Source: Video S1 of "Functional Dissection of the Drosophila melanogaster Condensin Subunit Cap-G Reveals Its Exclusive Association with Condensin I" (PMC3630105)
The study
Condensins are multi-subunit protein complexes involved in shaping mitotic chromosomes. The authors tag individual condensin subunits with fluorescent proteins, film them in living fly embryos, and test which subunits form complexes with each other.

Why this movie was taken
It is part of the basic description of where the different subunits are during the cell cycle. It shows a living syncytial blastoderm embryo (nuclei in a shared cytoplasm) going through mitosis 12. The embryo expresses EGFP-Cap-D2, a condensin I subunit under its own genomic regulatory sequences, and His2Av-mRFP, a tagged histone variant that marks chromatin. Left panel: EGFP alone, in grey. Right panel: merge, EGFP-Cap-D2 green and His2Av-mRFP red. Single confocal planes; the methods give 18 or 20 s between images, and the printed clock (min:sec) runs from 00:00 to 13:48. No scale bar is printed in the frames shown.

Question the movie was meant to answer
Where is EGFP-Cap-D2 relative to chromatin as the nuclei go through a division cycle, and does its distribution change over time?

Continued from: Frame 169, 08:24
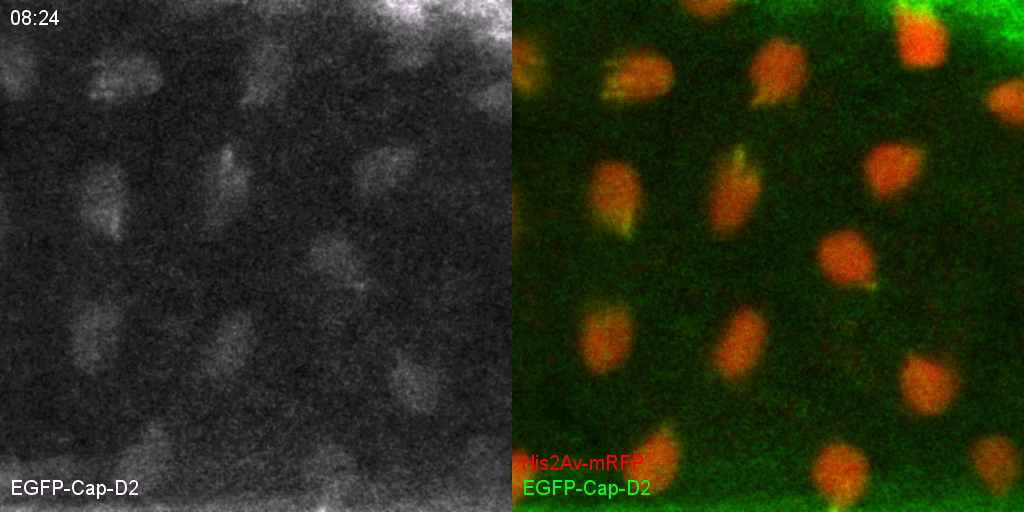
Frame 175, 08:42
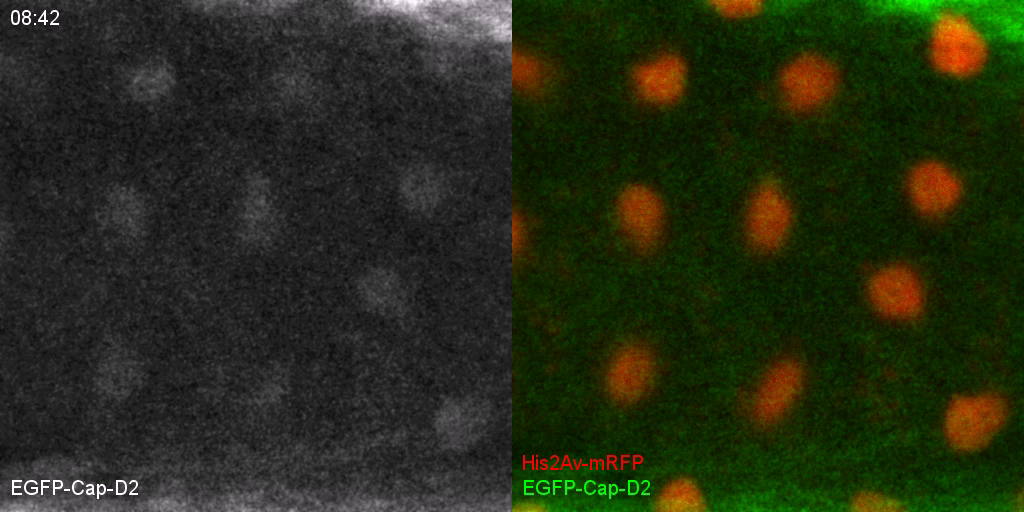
The daughter nuclei are in telophase, and condensin I is coming off the last chromosome arms. Nearly all the Cap-D2-rich trailing tips seen at 08:24 are gone 18 s later, including the streaks on the upper-left sets; only the central-left set keeps a faint one. His2Av now forms compact, smooth ovals, so these arms have probably retracted into the main mass as well as losing Cap-D2. The former laggards now look much like the leaders, which fits tips being the last regions to unload.

Cap-D2 is not yet excluded: a weak, even haze remains over every mass, about 1.3 to 1.8 times the surrounding cytoplasm. It could be residual bound condensin or protein trapped as envelopes reform, which no marker here can distinguish. The chromatin masses are still contracting slightly, so swelling has not begun.

The collective drift continues, with right-hand nuclei moving farther than left-hand ones and the field spreading by roughly 4% in 18 s. The cortex is therefore probably flowing and stretching rather than the embryo simply sliding.

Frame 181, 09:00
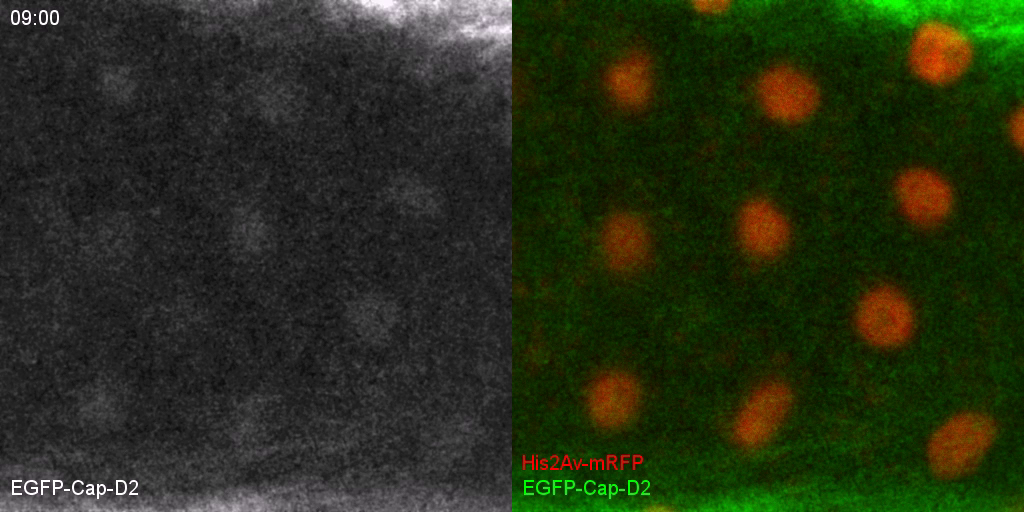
Telophase chromatin continues to give up its Cap-D2. The even haze left at 08:42 weakens over most daughter nuclei, most clearly in the lower-right one, but on average it still stands about a third above the cytoplasm. His2Av remains strong in most of them, so a change of focus is unlikely to explain the whole drop, although the left-hand nucleus dims in both markers. The slower decline after the abrupt anaphase loss suggests a small residual pool, either still bound or caught inside reforming envelopes and leaving slowly. Cap-D2 is not yet excluded as it was at 00:00.

The last Cap-D2-bearing tip, on the central nucleus, is gone, and that nucleus shortens and widens into a rounder mass, consistent with final arm retraction. The lower-middle nucleus is still oblong. Swelling is just beginning: most nuclei that can be followed widen by about 3–11% in 18 s while His2Av dims by about a tenth, as expected if chromatin starts to decondense and envelopes begin to work.

The cortical drift changes course: its sideways component reverses, and left-hand and right-hand nuclei now move about equally.

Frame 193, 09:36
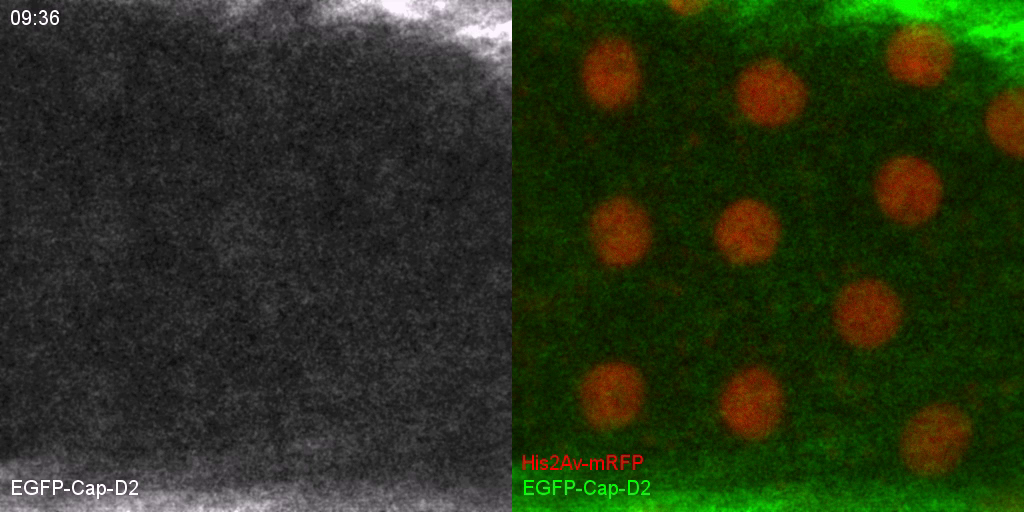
The daughter nuclei are now swelling quickly as they move from telophase back toward interphase. Over 36 s most widen by roughly a tenth to a fifth, some more, and the oblong lower-middle nucleus rounds up. His2Av becomes dimmer and more even within sharper, smoother outlines, as expected when chromatin decondenses and spreads through a larger volume. Functional envelopes are probably already drawing in protein and water, although no envelope marker shows this.

Cap-D2 has nearly lost its enrichment: the right-hand and lower nuclei reach the cytoplasmic level by 09:36, while the central and upper-left ones still hold up to about a fifth more, so the former laggards are last here too. Swelling would dilute a trapped pool if Cap-D2 is not imported, so this final fade need not be further unbinding, unlike the abrupt anaphase loss. No dark discs have appeared, so exclusion is not yet restored.

The cortex pauses around 09:18 and then begins to flow back, against its direction during anaphase. The right-hand nuclei move most and the lower-left ones are nearly stationary, and the nuclei start to draw together.

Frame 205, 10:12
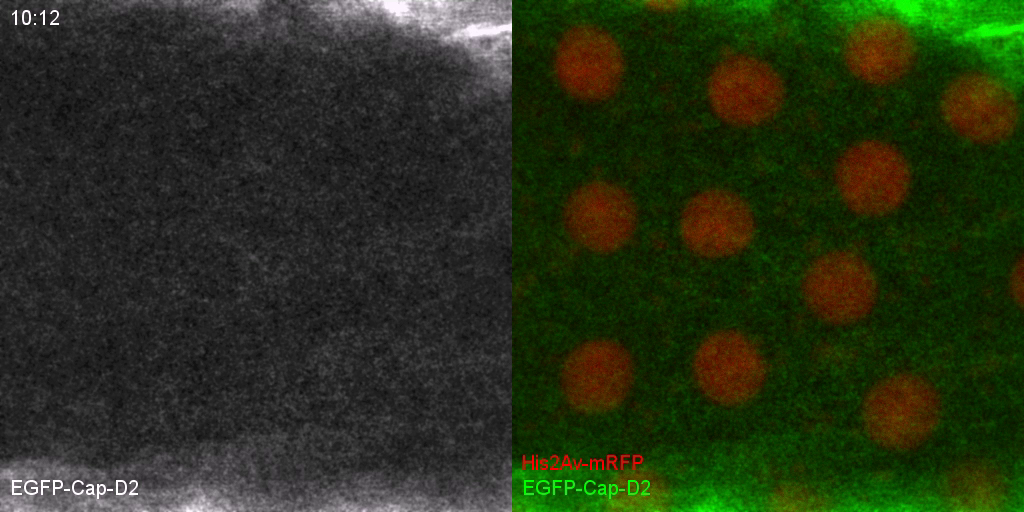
The daughter nuclei are in early interphase and still swelling, probably by importing protein and water through working nuclear pores. Most widen by a further 7–11% in 36 s, and the oval upper-left nucleus becomes rounder. An 8% gain in diameter means roughly a quarter more volume, so the accompanying fall of about a fifth in His2Av signal fits dilution of decondensing chromatin rather than histone loss. Its texture stays even.

Cap-D2 keeps falling inside the nuclei, but no faster than His2Av, and the central haze is gone. Dilution of a pool trapped at envelope closure could therefore explain the fall without active export. By 10:12 the nuclei average about 5% below the surrounding cytoplasm, a difference close to the noise; if real, Cap-D2 is not flowing back in freely as the nuclei enlarge. Clear dark discs have not returned, so exclusion is at most beginning.

Right-hand nuclei again drift farther than left-hand ones, and the lower-left nuclei now move too. Spacing shrinks by about 4–6% along each axis, so the cortex, which was stretching at 08:42, is now compressing.

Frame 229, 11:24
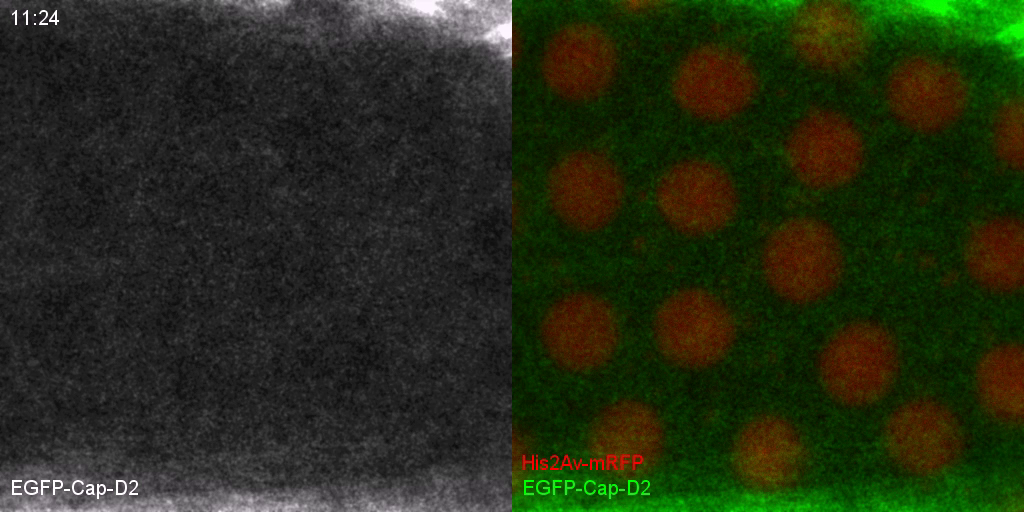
The daughter nuclei are settling into interphase 13: swelling continues but slows, with most widening by less than a tenth in 72 s compared with about that much in the previous 36 s. His2Av stays even and dims by nearly a fifth inside smooth, round outlines, consistent with open chromatin spread through a larger volume. DNA replication has probably started, since these cycles lack a real gap phase, but nothing here marks it.

Cap-D2 exclusion is returning. The fall is gradual, and by 11:24 the measurable nuclei average about 15% less Cap-D2 than the cytoplasm around them. By eye this gives only faint dark patches, clearest on the left and lower right, and it is about half the deficit seen at 00:00.

The cortex keeps compressing, by about 10% along each axis: lower nuclei move up toward nearly stationary upper-left ones, bringing more nuclei into view. Sideways drift briefly reverses around 10:48, then resumes. In other fly embryos, collective nuclear movements follow anaphase and take a large part of the next interphase to settle (PMC3813724); such mechanical relaxation may explain this packing.

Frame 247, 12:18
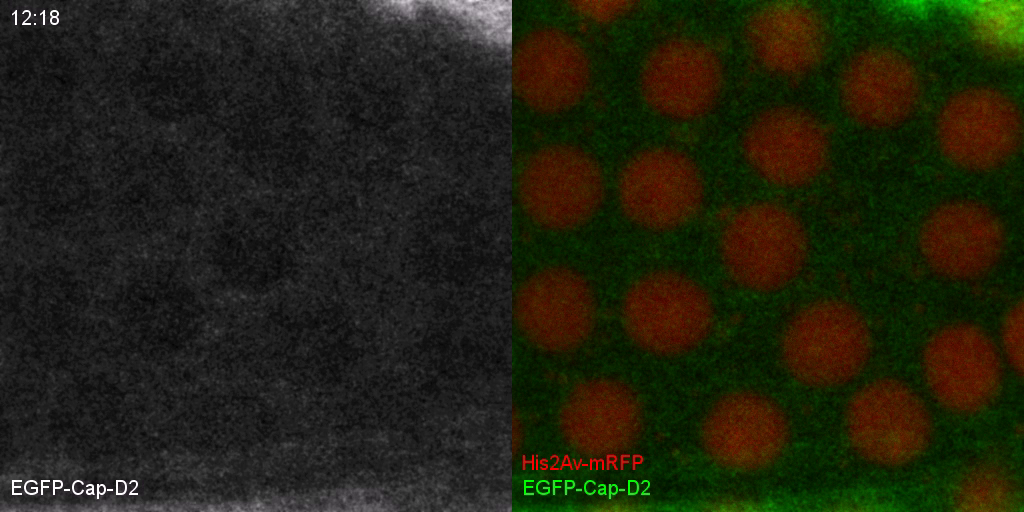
The daughter nuclei are restoring the interphase distribution of Cap-D2, keeping it in the cytoplasm and away from chromatin. The deficit deepens from about 15% at 11:24 to about 20% at 12:18. Faint dark discs emerge by 12:00 and are clear by 12:18 over the central nucleus and its lower-left neighbour, matching their His2Av outlines; the other measurable nuclei also fall below the cytoplasm, less visibly. Exclusion is still weaker than at 00:00, so some nuclear Cap-D2 may remain.

The nuclei still widen, by up to about a tenth, yet His2Av no longer dims and looks slightly stronger in several. Selective import probably explains this: the nuclei take in histone, including for chromatin being replicated, while Cap-D2 is kept out or exported. This argues against dilution alone, although a plane nearer the nuclear equators could also sharpen outlines and deepen the discs. The cytoplasm itself dims by about a tenth, and the nuclei lose more than that, so a falling nuclear share creates the contrast; the shared dimming could reflect the changing plane.

Cortical compression persists, with lower nuclei still moving toward the upper-left ones and right-hand nuclei drifting farther than left-hand ones.

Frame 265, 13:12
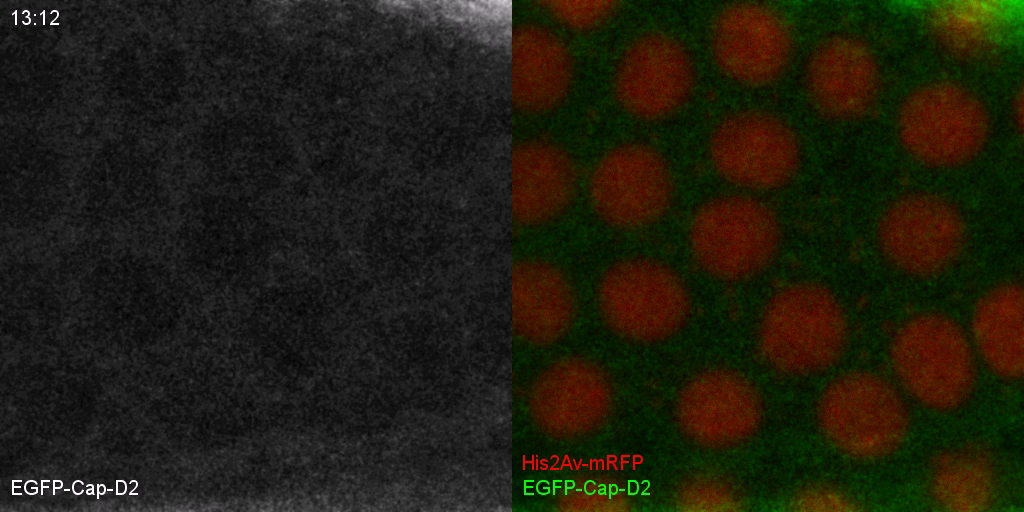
The nuclei are now in interphase 13 with swelling almost stopped: most keep nearly the same diameter over 54 s, so rapid postmitotic enlargement is giving way to slower growth. His2Av stays even and appears slightly stronger in several nuclei, consistent with continued histone import and chromatin replication, although neither is measured here.

Cap-D2 exclusion holds steady rather than deepening. Nuclei across the field, including upper-left and lower-right ones, stay at about 80% of the surrounding cytoplasm, and their faint dark discs recur in successive frames despite the noise. Nuclear and cytoplasmic signals both dim by about a tenth, so their balance is unchanged while the overall fading probably reflects focus or bleaching. Since swelling is small, dilution can hardly maintain this difference; sustained exclusion or export is more likely. The contrast remains modest, so some nuclear Cap-D2 may persist.

Cortical compression continues more slowly, with lower nuclei moving toward upper ones and the nucleus-poor gap right of centre narrowing slightly. The lower-right nucleus becomes a little more oblong between close neighbours, perhaps deformed by crowding or local cytoskeletal forces.

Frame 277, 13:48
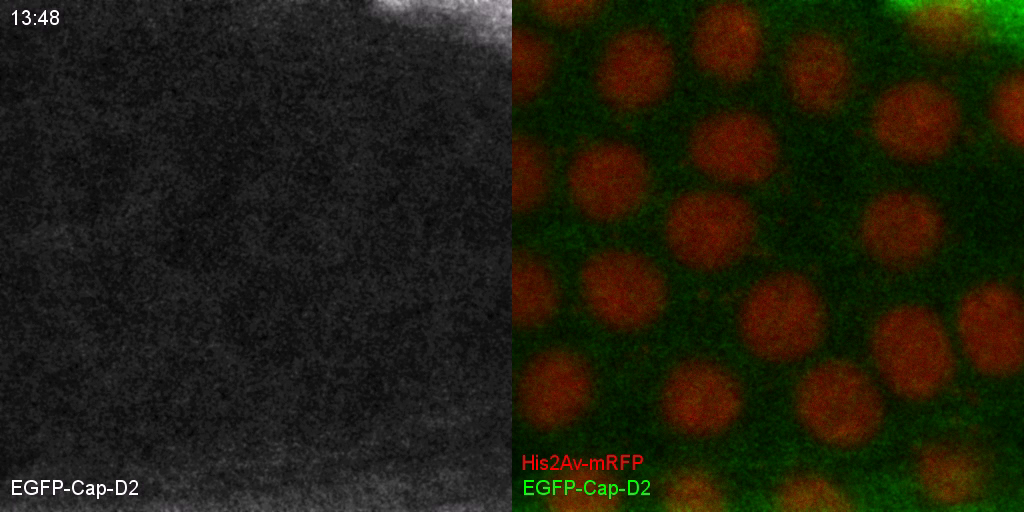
The nuclei remain in interphase 13 with little change: His2Av fills them evenly, no threads form, and most keep their diameter, so swelling has essentially paused.

Cap-D2 exclusion weakens slightly but is not lost. The faint dark discs are patchier by 13:48, yet all measurable nuclei still hold less than the surrounding cytoplasm, on average about 85% compared with about 80% at 13:12. Contrast also faded before mitosis 12, but re-entry for mitosis 13 is unlikely this early, because interphase 13 normally lasts longer; a small focal shift is a simpler explanation, since the nuclei also appear very slightly smaller.

The cortex now slides sideways almost as a sheet, with lower nuclei still moving slightly toward upper ones, so compression is minor compared with bulk flow.

Over the cycle, Cap-D2 starts mainly cytoplasmic, loads in prophase, coats chromosomes into anaphase and leaves through late anaphase and telophase. This fits reversible, cell-cycle-regulated binding, with interphase exclusion only partly restored here.

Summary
Nuclei in this syncytial embryo divide almost in step, as a mitotic wave, probably of Cdk1 activity, crosses the shared cytoplasm. Condensin I, reported by Cap-D2, binds chromatin reversibly during each cycle. At 00:00 Cap-D2 is mainly cytoplasmic, nuclei holding about 70% of the cytoplasmic signal, and His2Av fills round interphase nuclei. Nuclear and cytoplasmic Cap-D2 equalise between 02:24 and 02:42, and Cap-D2 is enriched on condensing chromatin by 03:36, with loading rising steeply to 04:12. Spindles, unlabelled here, gather the Cap-D2-coated chromosomes through prometaphase (04:48–05:24) toward metaphase (about 06:00–06:36), where Cap-D2 relative to His2Av levels off. Sisters visibly separate by 07:12 in leading nuclei and around 07:48 in laggards, with Cap-D2 along their arms. Cap-D2 then leaves rapidly between about 07:48 and 08:42, poleward chromatin first and arm tips last, probably as Cdk1 activity falls and phosphatases act, while chromatin retracts into compact masses. A residual haze fades as daughter nuclei swell and decondense from about 09:00, and Cap-D2 reaches the cytoplasmic level by about 09:54. Weak nuclear exclusion then returns gradually, to about 80% of the cytoplasm from 12:18 to 13:12, and eases slightly by 13:48. The cortex stretches during anaphase and flows back, compressing, from about 09:18.

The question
Cap-D2 distribution changes strongly with the cycle. It is weaker in interphase nuclei than in cytoplasm (00:00), enters and accumulates on chromatin in prophase (03:36–04:12), overlaps His2Av along chromosomes through metaphase (05:24–06:36) and coats separating arms in anaphase (07:12–07:48). Release begins in leading sets by about 07:30–07:48, is mostly complete by 08:42, and ends by about 09:54. The movie answers this clearly for mitotic association and release. For interphase, exclusion is real but partial, and its depth depends on unknown background. Centromere enrichment and timing relative to envelope breakdown remain unresolved, because neither structure is marked. One protein subunit also cannot show the behaviour of whole complexes: in the companion movies, SMC2 is also excluded from interphase nuclei, whereas Cap-G is concentrated inside them (Videos S2 and S3).

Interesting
1. Cap-D2 accumulates while chromatin still occupies round territories (03:36). Condensin I may therefore load before full envelope breakdown, unlike the usual vertebrate picture (PMC6028534). In Video S2, SMC2 also marks chromatin threads in round nuclei whose interior is still darker than the cytoplasm, which supports this. Yet total nuclear Cap-D2 exceeds the cytoplasm about 4.5 min before sisters separate, and SMC2 only about 3 min before, so some Cap-D2 may enter without a full complex. Confidence: moderate, since partial envelope opening is invisible and the embryos differ. Test: co-image two differently tagged subunits with a nucleoporin and an inert nuclear-exclusion reporter.

2. Cap-D2 leaves poleward chromatin before trailing arm tips (07:48–08:24). Arms still resolving may keep condensin longer, or a phosphatase gradient may start unloading near the poles. The markers stay in register, so movement between exposures is not the cause, and SMC2 and Cap-G show the same order in Videos S2 and S3. Confidence: high for the order, low for the cause. Test: fast volume imaging with a centromere marker, then perturb phosphatases or midzone Aurora B.

3. Nuclei that start loading late also enter anaphase and release Cap-D2 late. Local mitotic state probably controls both steps. Confidence: high for the lag, moderate for the cause. Test: image a Cdk1 activity sensor alongside Cap-D2, and compare phosphosite mutants of condensin.

